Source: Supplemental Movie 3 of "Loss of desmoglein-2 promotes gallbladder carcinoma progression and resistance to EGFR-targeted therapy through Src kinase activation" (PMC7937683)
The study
The authors reduce the desmosomal cadherin Dsg2 by shRNA in two human gallbladder carcinoma cell lines, SNU308 and JCRB1033, and compare them with cells carrying a non-targeting shRNA (shCtrl), asking what Dsg2 does in growth, movement and signalling.

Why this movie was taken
It is one of four movies of the migration assay. Cells were grown for 24 h on the two sides of an Ibidi culture insert, the insert was removed to leave a cell-free gap, and the cells were filmed live at 37 °C with a 20x objective. The image is a single grey transmitted-light panel with no fluorescent marker, label, clock or scale bar. The four movies probably cover two lines, each as shCtrl and shDsg2, but which line and shRNA this one shows is not stated. Filming is stated as 12 h; the interval is given as 15 min in the methods and 5 min in the figure legend, and the 73 frames match neither over 12 h.

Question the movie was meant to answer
How do the cells at the edge of the gap move over time, and how far?

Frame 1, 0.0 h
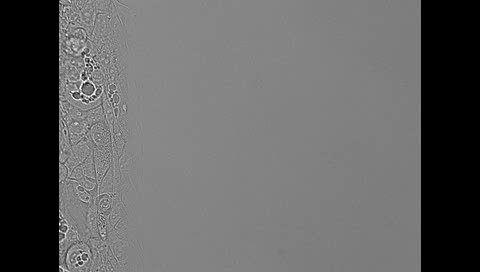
The system is a sheet of gallbladder carcinoma cells that has just gained a free edge. Within such a sheet, cadherins join neighbours. Dsg2 does so at desmosomes, linked through plakoglobin, plakophilin and desmoplakin to keratin filaments, so cells share mechanical load; in other epithelia it also influences growth and motility signalling. When cells lose neighbours on one side, they typically polarise toward the space: Rac and Arp2/3 drive actin into lamellipodia, integrins grip the substrate, and myosin pulls the cell body forward, while junctions decide whether followers are towed along or cells leave singly. The assay asks how far and how cohesively this edge moves; whether these cells retain Dsg2 is not stated.

At present the sheet is confluent and has not invaded the gap, which holds no cells; the opposite front is out of view. The margin is nearly straight, as the insert wall left it, and several border cells lie stretched along it rather than pointing outward. The outermost cytoplasm is so thin that its limit is hard to place, and no broad lamellipodium is clear. Some cells hold clusters of round, refractile bodies, probably vacuoles or lipid droplets, and a large rounded profile containing similar bodies may be a heavily vacuolated or engulfed cell.

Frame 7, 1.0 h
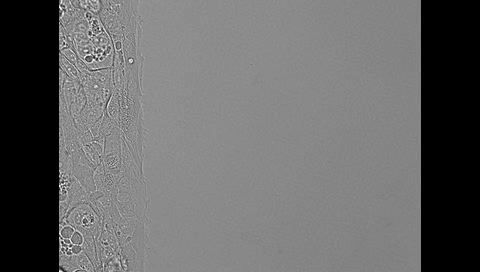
The border cells are beginning to work at their free edge while still moving as one sheet. By 0.7-1.0 h a thin, uneven fringe with small bulges and fine spikes lines the margin, where it was barely resolvable before; probably Rac- and Arp2/3-driven actin is making small lamellipodia and filopodia, though sharper focus may add to the contrast.

True advance is small or uncertain. The margin lies slightly farther into the gap, but cells several rows back have shifted outward by a similar amount, and all have travelled much farther along the edge, by about a tenth of the field width. Movement this uniform could be stage drift, but the companion sheets of this assay travel far less along their edges in their first hour, so collective sliding is at least as likely. Neighbours keep their order, border cells stay stretched along the margin and none leaves, so junctions are holding, whatever the Dsg2 level.

In the large vacuolated cell, the biggest vacuole shrinks and is lost between 0.2 and 0.5 h while smaller ones persist, suggesting emptying or fragmentation. Its several nucleus-like profiles suggest a multinucleate cell.

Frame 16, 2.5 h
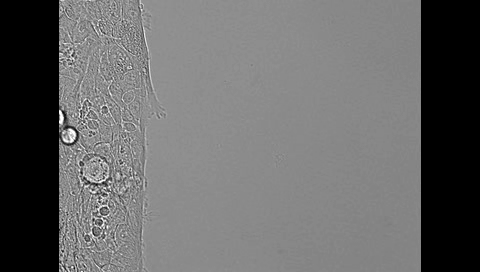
The edge is now polarising unevenly: one stretch of the border becomes the main protrusive site while most of the front barely advances. A spiky fan appears there by 1.3 h and stays modest until 2.0 h. By 2.2 h it has become a tapered process with a splayed tip, reaching obliquely into the gap and little longer at 2.5 h. Actin polymerisation probably drives the tip, with integrin adhesions holding it. The smooth, taut margin behind it suggests actomyosin tension. Elsewhere, small fans and spikes come and go, and no cell detaches.

The tip stays nearly fixed in the field while interior cells travel far along the margin, and the granular border cell, which lay behind the fan at 1.3 h, slides past it but travels less than they do. Stage drift alone cannot explain this: cells must be shifting or stretching along the edge. The tip leans against their direction of travel, so it may partly be an anchored site from which the passing border is drawn out.

Strongly refractile rounded cells come into view. The largest loses its sharp halo between 2.0 and 2.2 h and looks granular beside blebby material. It may be dying, but mitotic rounding or a focus change remains possible, and no division is visible.

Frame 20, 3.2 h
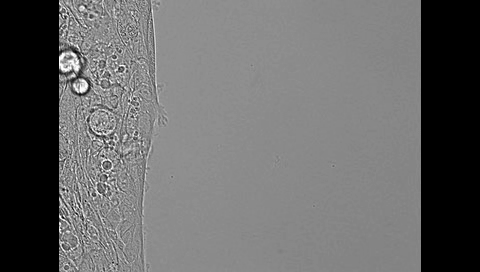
The protruding part of the edge is being filled in from behind rather than extended. The splayed tip holds almost the same position through 3.0 h; by 3.2 h only a short, spiky fan projects beyond a margin that has moved out around its base. The notch beside it has become a broad shoulder, while the margin farther along that side barely advances. Adhesions probably held the tip as actomyosin tension and arriving cells straightened the contour.

The blebby, granular material beside the large round cell is now reaching the border. It moves outward as it slides away from the notch side, and where it meets the margin a small bulge appears by 2.7-2.8 h and travels along the edge with it. This looks like a blebbing cell or cell remnant being pressed toward the free edge.

Interior cells keep streaming in the same direction, far more than they move outward, and a vacuole-bearing border cell has slid up behind the protrusion. Because the tip stays put, this favours sliding or stretching within a connected sheet, with different cells successively occupying the protrusive site.

The large granular round cell travels with its neighbours without cleaving or fragmenting, which weakens active mitosis or rapid death. No border cell detaches.

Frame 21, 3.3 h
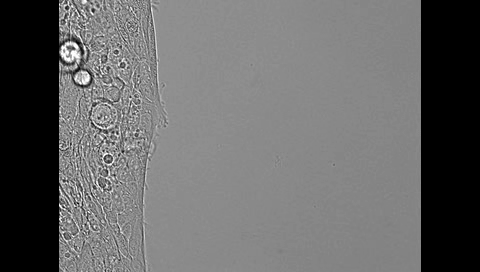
The border cells are widening their grip at the protrusion while its tip stays put. The splayed fan has narrowed into a short pointed wedge: its outermost point has hardly moved, but the margin behind it has moved slightly outward, so the filling-in continues. On the notch-side flank, the small bulge at the outer end of the blebby material stands out more clearly as a thin, translucent rim beyond the margin. Because it has travelled with that material, it is more likely a bleb or the edge of the same cell being pressed out than a new protrusion of a border cell. On the other side, a faint tuft has become a small curved spike. Elsewhere, the slight outward shift is matched by cells behind, so active spreading there remains uncertain.

The interior cells, with the large granular round cell, again slide along the edge away from the notch side, about twice as far as the blebby material and the vacuoles in the border cell. This is shear between rows: probably adhesions at the front restrain border cells while neighbours slide or stretch past without visible gaps. The granular cell still shows no cleavage or fragmentation, and no border cell detaches.

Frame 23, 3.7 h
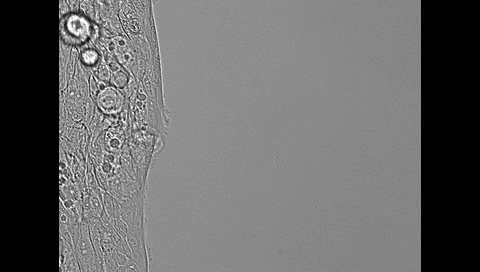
The blebby material is being pressed out at the margin as a distinct lobe, while the old process is absorbed into the front. The thin rim seen at 3.3 h becomes by 3.5 h a smooth, rounded lobe that persists at 3.7 h and stays joined to the granular material just inside the border, which moves outward with it. It could be a slow or repeated bleb, or the front of a small cell squeezing between border cells; an ordinary lamellipodium of a border cell fits its granular root less well. Blebs in other cells usually retract within minutes, so persistence argues against a single bleb, though sampling is sparse. Beside it, the two-pronged wedge becomes a short row of spikes reaching almost the same limit, as the margin behind fills in.

The rows still shear: the granular round cell slides along the edge away from the notch side about three times as far as the border cell's vacuoles. Interior cells also shift outward at least as much as the margin, which suggests followers are pressing toward an adhesion-restrained front. No border cell detaches, and the granular cell does not cleave.

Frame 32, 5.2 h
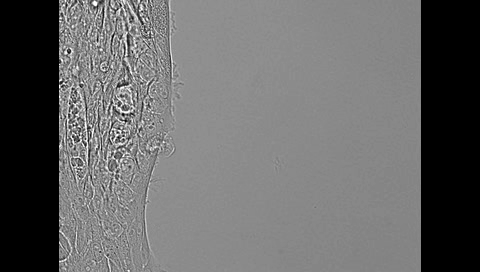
The sheet is now gaining ground unevenly: border cells on the side of the protrusion facing away from the notch move outward, by about 4% of the field width, while the notch margin barely shifts. This difference along one front argues for real movement rather than uniform drift. Interior cells move outward by a similar amount, so the advance looks collective. The lobe persists and broadens, and by 5.0-5.2 h coarse granules fill it as the blebby mass behind begins to cross the margin. This favours a cell or remnant being squeezed out over a lamellipodium. Around it, fans of fine, probably filopodial spikes extend and shorten from 4.0 h on both flanks, without the notch advancing.

Streaming along the edge, until now away from the notch, slows by 4.3-4.7 h and begins to reverse by 5.2 h, perhaps as tension builds or cells ahead stop yielding. No border cell detaches.

The granular round cell becomes coarser and smaller from 4.7 h, making degeneration, possibly inside a neighbour, more likely than division. Beside it, the vacuolated cell's large vacuole gives way to many small inclusions by 5.0 h, suggesting fragmentation or emptying, though focus may contribute.

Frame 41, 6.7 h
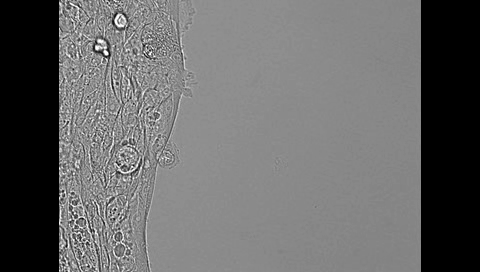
The sheet has reversed: it now streams along its edge toward the notch side, opposite to its travel in the first hours, while outward gain stays local. On the flank away from the notch, border cells move outward behind broader, ragged lamellipodial fringes, whereas the notch margin barely changes. A smooth, taut edge now spans from this flank to the lobe, probably tensioned by actomyosin.

The granular round cell moves far along the edge, and the vacuoles ahead of it apparently move farther, so their separation grows. This suggests that the row is stretching as well as sliding past slower border cells. Front adhesions probably provide the restraint.

The granular mass at the lobe finishes crossing the margin: between 5.3 and 5.8 h it passes beyond the border line, and by 6.0 h it has condenseded into a compact round body that keeps a thin, ruffled skirt. It is probably a small cell or a remnant of the blebby cell squeezed out at the margin; it remains against the sheet, so detachment is not shown.

The granular round cell becomes rounder and sharply bounded without shrinking further or cleaving. This weakens progressive degeneration; a persistent or engulfed vacuolated cell remains possible.

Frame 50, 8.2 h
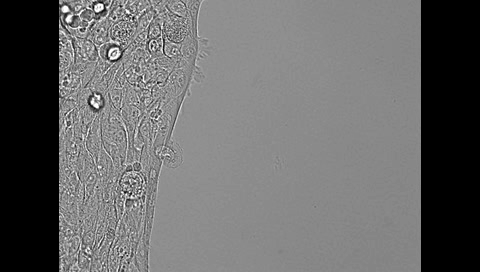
The sheet keeps gaining ground on the flank away from the notch, while cells deeper inside slide toward the notch. The flank margin moves outward while the lobe and the far notch margin hardly shift in the same frames, so this is real cell movement. The margin there passes beyond much of the earlier ragged fringe and fills it in. Border cells near this flank move outward and hardly travel with the stream, so rows still shear. Short spiky fans persist, and a taut edge, probably under actomyosin tension, still spans to the lobe.

The granular round cell moves quickly until 7.0 h, then slows, while the refractile cluster behind it keeps going and closes the distance. Behind this cell the row therefore shortens, and the intervening cells are probably compressed or rearranging. It keeps its rim of vacuoles and does not cleave.

The lobe keeps its place overall, slipping back a little from the notch near 7.5 h, as its compact body becomes flatter and crescent-like within a ruffled skirt. The ruffled skirt suggests a living, adherent cell or cell part, although its blebby origin leaves a remnant possible. No border cell detaches.

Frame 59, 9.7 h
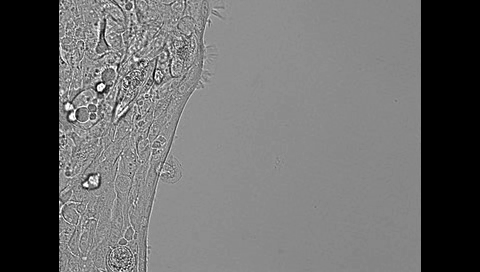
The sheet is shearing strongly, and cells in the transition zone are being drawn out along the flow. The refractile cluster and the granular round cell travel far toward the notch side, the vacuolated cells between them and the border move less, and the granular border cell only slightly, about a quarter as far as the cluster. One refractile round cell becomes wedge-shaped by 9.0 h and a thin spindle by 9.7 h, and a round granular neighbour elongates too. Cells respreading could look similar, but the shared alignment favours stretching between fast and slow rows, with junctions probably transmitting the pull.

The flank away from the notch again gains a little ground behind its spiky fans, whereas the notch margin stays put. The edge between becomes slightly more concave, as expected if actomyosin tension spans two adhesive sites. In other epithelia, convex edges crawl by lamellipodia and concave ones pull in like a purse string (PMC12527913), which fits a spiky flank beside a smooth edge.

The lobe is not as firmly anchored as I said: it slides a short way along the margin until about 9.3 h, keeping its skirt as its crescent body flattens. No border cell detaches.

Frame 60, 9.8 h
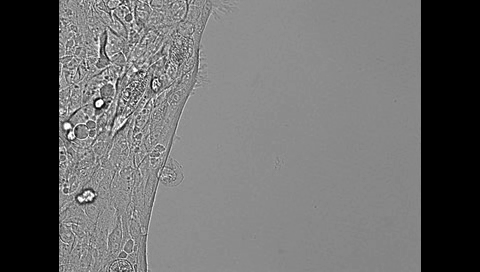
The sheet is still shearing along its edge, with speed falling off toward the margin. In this interval the refractile cluster deep in the sheet travels about twice as far toward the notch as the border cell's vacuoles and more than twice as far as the granular border cell, while the lobe moves least. All rows step farther than just before, but so do the cells in the assay's other movies at this step, so it probably spans more time rather than a faster flow. Adhesions near the flank probably hold the granular cell back while junction-linked rows slide or stretch past. The spindle cell's leading tip moves slightly farther than material behind it, which fits continued drawing-out along the flow.

Outward gain stops locally. The flank margin beside the granular cell draws back a little, leaving short fine spikes, perhaps retraction fibres after an actomyosin pull, while a neighbouring fan farther from the notch reaches farther into the gap. One interval cannot show whether the retreat will last.

The lobe creeps along the margin again with its skirt intact, so its sliding had not ended at 9.3 h. No border cell detaches.

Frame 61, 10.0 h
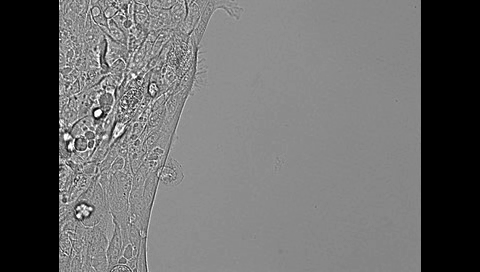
The border cells farthest from the notch are now concentrating their protrusion. The broad spiky fan of 9.8 h has become a single tapered process with a forked tip, its near side curving smoothly back to the margin. Actin probably drives the tip, integrin adhesions hold it, and actomyosin tension pulls the edge between into an arc. It resembles the process at 2.3 h, which later cells filled in. Beside it, the flank margin next to the granular border cell draws back slightly again behind persistent fine spikes, so the retreat was not a single-interval flicker.

Interior cells still slide toward the notch, fastest at the deep refractile cluster, slower at the spindle cell and slowest near the edge. The large round cell ahead moves less than the cluster, so cells between them must be compressing or rearranging. The spindle cell now looks broader, which does not support the continued drawing-out I inferred at 9.8 h. The lobe stays put, the notch margin is unchanged, and no border cell detaches.

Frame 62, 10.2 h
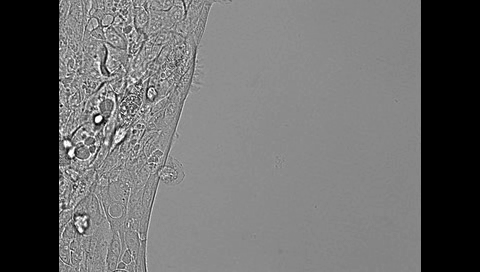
The sheet loses its farthest protrusion from this stretch of edge. The forked process seen at 10.0 h is gone by 10.2 h, leaving only a low, ragged fringe. Its adhesions probably released and actomyosin pulled it back, but the site lies at the limit of view, so the process may instead have swung or moved out of sight. Its anchoring was therefore probably less secure than I suggested. Beside it, the flank margin near the granular border cell slips back slightly again behind shorter spikes, so this part of the front has stalled or is yielding a little.

Interior cells keep streaming toward the notch. The deep refractile cells move farthest, the spindle cell less, and the border cell's vacuoles only slightly, so the rows still shear without visible gaps. The spindle cell is not clearly longer. The lobe and notch margin barely move, and no border cell detaches.

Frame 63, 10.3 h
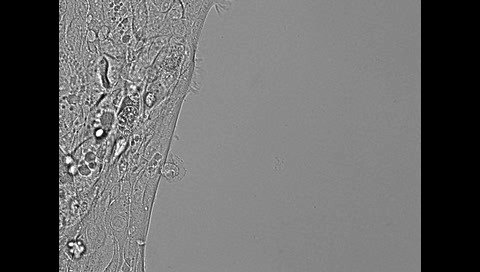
The border cells at the limit of view are protruding again: where only a low fringe remained at 10.2 h, curved, pointed spikes now fan into the gap and the margin beneath lies slightly farther out. The loss I reported was therefore brief. The process may have swung out of view and back, or actin may have built a new one. Beside the granular border cell, the margin hardly moves and its fine spikes persist, so the retreat has paused.

The stream toward the notch continues. Deep cells step about twice as far as in the previous interval, but so do cells in the assay's other movies at this step, so it probably spans about twice the time and the speed is little changed. The large refractile round cell ahead moves farthest, the vacuolated cluster and bright bodies less, the spindle cell less again, and the border cell's vacuoles only slightly. Junctions probably transmit this pull while front adhesions resist it.

The granular round neighbour looks more compact beneath a smooth, tapered cap, perhaps deforming in the shear, though focus could contribute. The lobe slips back a little along the margin, against the stream, and no border cell detaches.

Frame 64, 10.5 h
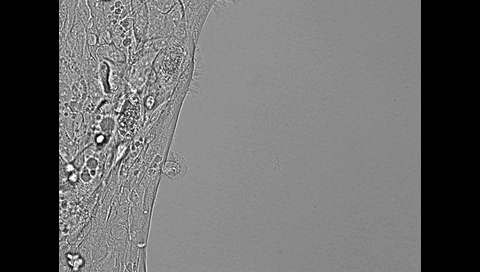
The border cells at the limit of view turn part of their renewed protrusion into slight outward gain: the margin there lies a little farther into the gap, while the pointed spikes of 10.3 h give way to a lower, fine fringe. Probably actin-driven extension is being filled in from behind, as at 3.2 h. Beside the granular border cell, the edge holds behind persistent fine spikes, so its retreat remains paused.

The sheet keeps shearing toward the notch. The large refractile round cell again moves farthest, the bright body and vacuolated cluster about half as far, and the border vacuoles barely move. The spindle cell now looks narrower and slightly longer, consistent with renewed drawing-out by junction-linked neighbours.

The granular round neighbour spreads into a broader, coarsely granular mass as its smooth cap shrinks. The compaction I described at 10.3 h was therefore not sustained; changing shape or focal plane could explain both. The lobe stays anchored, and no border cell detaches.

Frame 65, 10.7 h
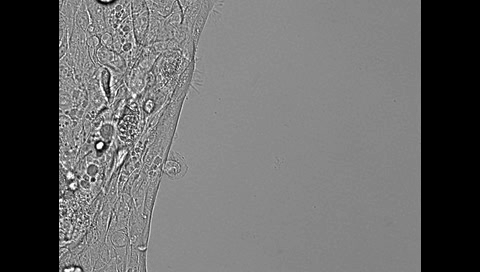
The sheet keeps shearing toward the notch, but the border cells at the limit of view do not hold the small gain of 10.5 h: their margin settles back slightly and the fine fringe shrinks to a few short spikes. This fits a cycle of weakly anchored actin protrusion and actomyosin retraction. Beside the granular border cell the edge stays put, its fine spikes clearer, perhaps partly through focus.

The large refractile round cell ahead is nearly carried out of view, and the bright body and vacuolated cluster also move well along. The border vacuoles move less, sliding past the lobe, which stays anchored. Closer to the notch, small bodies in the border row move more than those vacuoles, so restraint is probably patchy.

A dark elongated cell deeper inside becomes club-shaped with a tapered leading end, probably deformed by junction-linked neighbours. The granular mass again looks compact, so its shape or focus is fluctuating. No border cell detaches.

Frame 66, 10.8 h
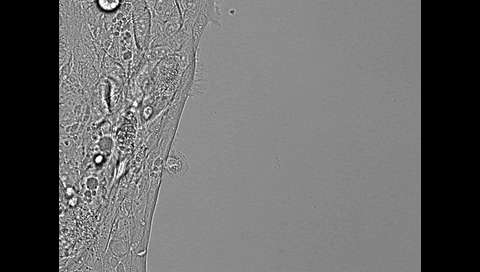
The deep rows of the sheet keep streaming toward the notch, with no sign that the flow has changed. Every row steps about twice as far as in the previous interval, but so do cells in the assay's other movies at this step, so it probably spans about twice the time. The bright refractile body and the vacuolated profiles around it move together and farthest, the coarse granular mass and spindle cell somewhat less, and the border vacuoles beside the lobe hardly at all. The granular border cell covers a little under half the deep row's distance, about the same share as in the previous interval, so its restraint at the flank has not clearly loosened.

The border cells at the limit of view rebuild a ragged, probably actin-driven fringe where only short spikes remained, continuing the protrusion-retraction cycle without clear lasting gain.

The club-shaped cell narrows without lengthening, so lateral squeezing or a focus change fits better than simple stretching. The lobe's crescent becomes more irregular inside its skirt, but it stays attached. The large refractile round cell ahead has left view, and no border cell visibly detaches.

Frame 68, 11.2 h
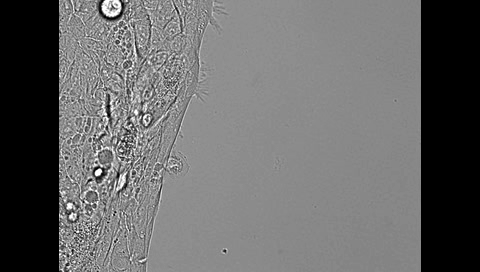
The sheet's flank is gaining ground again while the deep rows keep streaming toward the notch. The margin beside the granular border cell moves outward over both intervals while the lobe and notch margin hardly shift, and its spikes fan out longer, as they do on the border cells at the limit of view. Actin-driven extension with renewed adhesion is the likely cause. The granular border cell shifts slightly outward and less than a third as far along the edge as the deep row, so it remains restrained.

The deep bright body, vacuolated profiles and spindle cell travel together at a steady pace, with the coarse granular mass lagging somewhat. The bright-rimmed round body nearer the margin and the border vacuoles move clearly less, and the lobe scarcely at all, so shear persists. Between flank and lobe the edge bends more sharply, probably under actomyosin tension, with only a tiny new projection along it.

A refractile rounded cell comes mostly into view behind the vacuole cluster; mitotic rounding and death remain indistinguishable. No border cell detaches.

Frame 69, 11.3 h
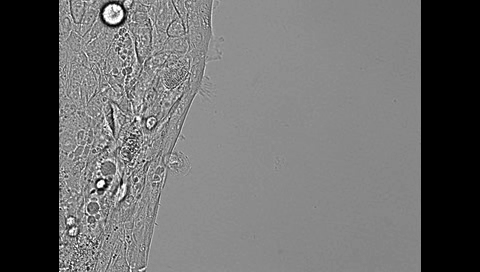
The border cells on the flank away from the notch are turning protrusion into ground gained. The long spikes near the limit of view have given way to a thin, pointed veil closer to the granular border cell. Beneath and beside it the margin has moved clearly outward, partly filling the hollow between the two spiky sites, while the notch margin hardly shifts. Probably branched actin is spreading a lamellipodium from the spike bases, although the same protrusion may have shifted along the edge with the stream. The neighbouring fan persists, and the lobe slips back a little, against the stream.

Deep rows still stream toward the notch: refractile bodies farthest inside move most, the spindle cell somewhat less. The coarse granular mass now lags well behind, covering about a third of the bright body's distance. The granular border cell rounds up and shifts slightly. The dark club-shaped cell becomes a sharply outlined wedge, perhaps deformed between rows or changing focus. No border cell detaches.

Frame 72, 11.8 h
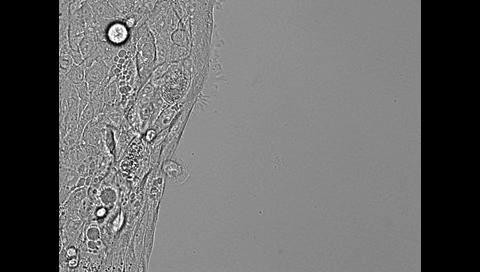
The sheet keeps sliding along its edge at a steady pace while the flank converts little of its protrusion into new ground. The thin veil persists at 11.5 h but breaks down by 11.8 h into a low row of short spikes, so the lamellipodial spread I proposed was not sustained. The margin there keeps only a slight outward gain. The neighbouring spike fan shifts toward the notch, suggesting that its adhesions turn over or slide.

The bright body, its vacuoles and the spindle cell travel farthest, the refractile round cell behind them clearly less, and the coarse granular mass and border vacuoles less than half as far as the bright body. The last step is the longest, but cells in the assay's other movies also step farther there, so it probably spans more time rather than a faster flow. Deep rows therefore both shear and stretch, probably pulling on junctions. The motion also reaches the front: the granular border cell moves along the edge, about a third as far as the bright body, and becomes a larger oval, and the lobe creeps toward the notch with its body rounding. The refractile cell does not cleave, and no border cell detaches.

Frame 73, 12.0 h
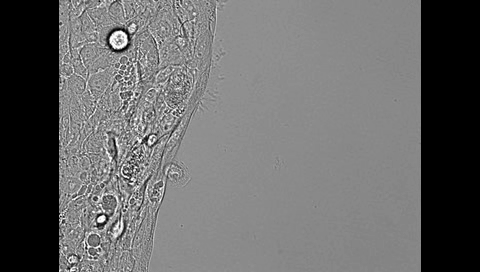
The sheet ends the record still streaming toward the notch, with slightly less difference between rows. The refractile round cell and the deep bright body move farthest, while the granular border cell, coarse granular mass and lobe cover roughly half that distance. Front adhesions may be yielding, so junction-linked border cells are carried with the rows behind, but one short interval is weak evidence. The spike fan beside the granular cell shifts along the edge too, so its adhesions turn over or slide, as suggested at 11.8 h.

Outward gain is small: the flank margin at the limit of view moves slightly into the gap, and the notch margin also shifts a little, though sliding of a slanted edge explains part of this.

The refractile cell still does not cleave, and no border cell detaches. Over the record this front shows cohesive movement, with much more travel along the edge, first away from the notch and then back toward it, than uneven advance into the gap. Whether Dsg2 contributes cannot be judged from this movie alone.

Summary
This is a sheet of gallbladder carcinoma cells facing a gap on one side. In other epithelia, actin protrusion, integrin grip and myosin tension move such an edge, while cadherin junctions link the rows; none of these molecules is visible here. At 0.0 h the border is nearly straight, and by 1.0 h it makes fine spikes. By 2.2 h one process reaches into the gap and is filled in from behind by 3.2-3.7 h. From 5.2 h the flank away from the notch advances collectively, while the notch barely moves. A taut, concave edge, probably under actomyosin tension, spans the two.

Meanwhile the sheet slides along its edge. It first streams away from the notch, fastest at about 1.5-2.5 h, stalls near 4.5-5 h, then reverses and streams toward the notch until the end, at a nearly steady pace late on. Deep rows outrun the border, so the sheet shears without visible gaps. The flank draws back slightly from 9.7 to about 10.7 h, then regains that ground as its protrusions extend and collapse. No border cell visibly detaches.

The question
Answered partly. The edge moves as a connected sheet, unevenly and in cycles. At the flank's far limit the margin lies about 18% of the field width farther into the gap at 12.0 h than at 3.7 h; the notch end shows almost no gain. Sliding of a slanted edge contributes, so this is not one cell's path. Frames at 3.7, 9.8 and 12.0 h show it best.

I do not measure from 0.0 h, because the first edge is hard to place. The specks in the gap lie in the optics, as they recur at the same places in two companion movies, so they cannot exclude stage drift. The better evidence for real movement is that rows, flank, lobe and notch move differently in the same frames, that the flow reverses, and that companion sheets show much less travel along their edges. About every third step is roughly twice as long in all four movies, so frames were probably dropped, and labelled times and apparent surges should not be read closely. Without scale, opposite front, certain interval or shRNA identity, speed, closure and Dsg2's role remain open. Elsewhere Dsg2 loss speeded wound closure in a melanoma line (PMC3928442), which need not hold here.

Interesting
1. Flow along the edge exceeds advance and reverses near 5 h. From 9.8 to 12.0 h a deep bright body travels about three and a half times as far as the granular border cell. Adhesions may brake the border while junctions transmit pull. The shear and reversal are quite certain, the mechanism a guess. Test: velocity mapping over a wider field and traction microscopy with Dsg2 depletion and rescue, or mild integrin or myosin inhibition.

2. Blebby, granular material beside a large round cell is carried to the margin, bulges out from about 2.8 h, crosses the border line at 5.3-5.8 h and persists as a compact body in a ruffled skirt to 12.0 h. It could be a small cell squeezed out of the sheet or a remnant of a dying one. Its path and persistence are clear, its identity uncertain. Test: nuclear and membrane reporters with a caspase dye.

3. Large vacuolated or granular round cells persist for hours, change texture and are not seen to cleave. They could be cell-in-cell structures, multinucleate cells or slowly dying cells. My confidence in any one is low. Test: two-colour mixed cultures, confocal sections and lysosome and DNA dyes, comparing shCtrl with shDsg2.

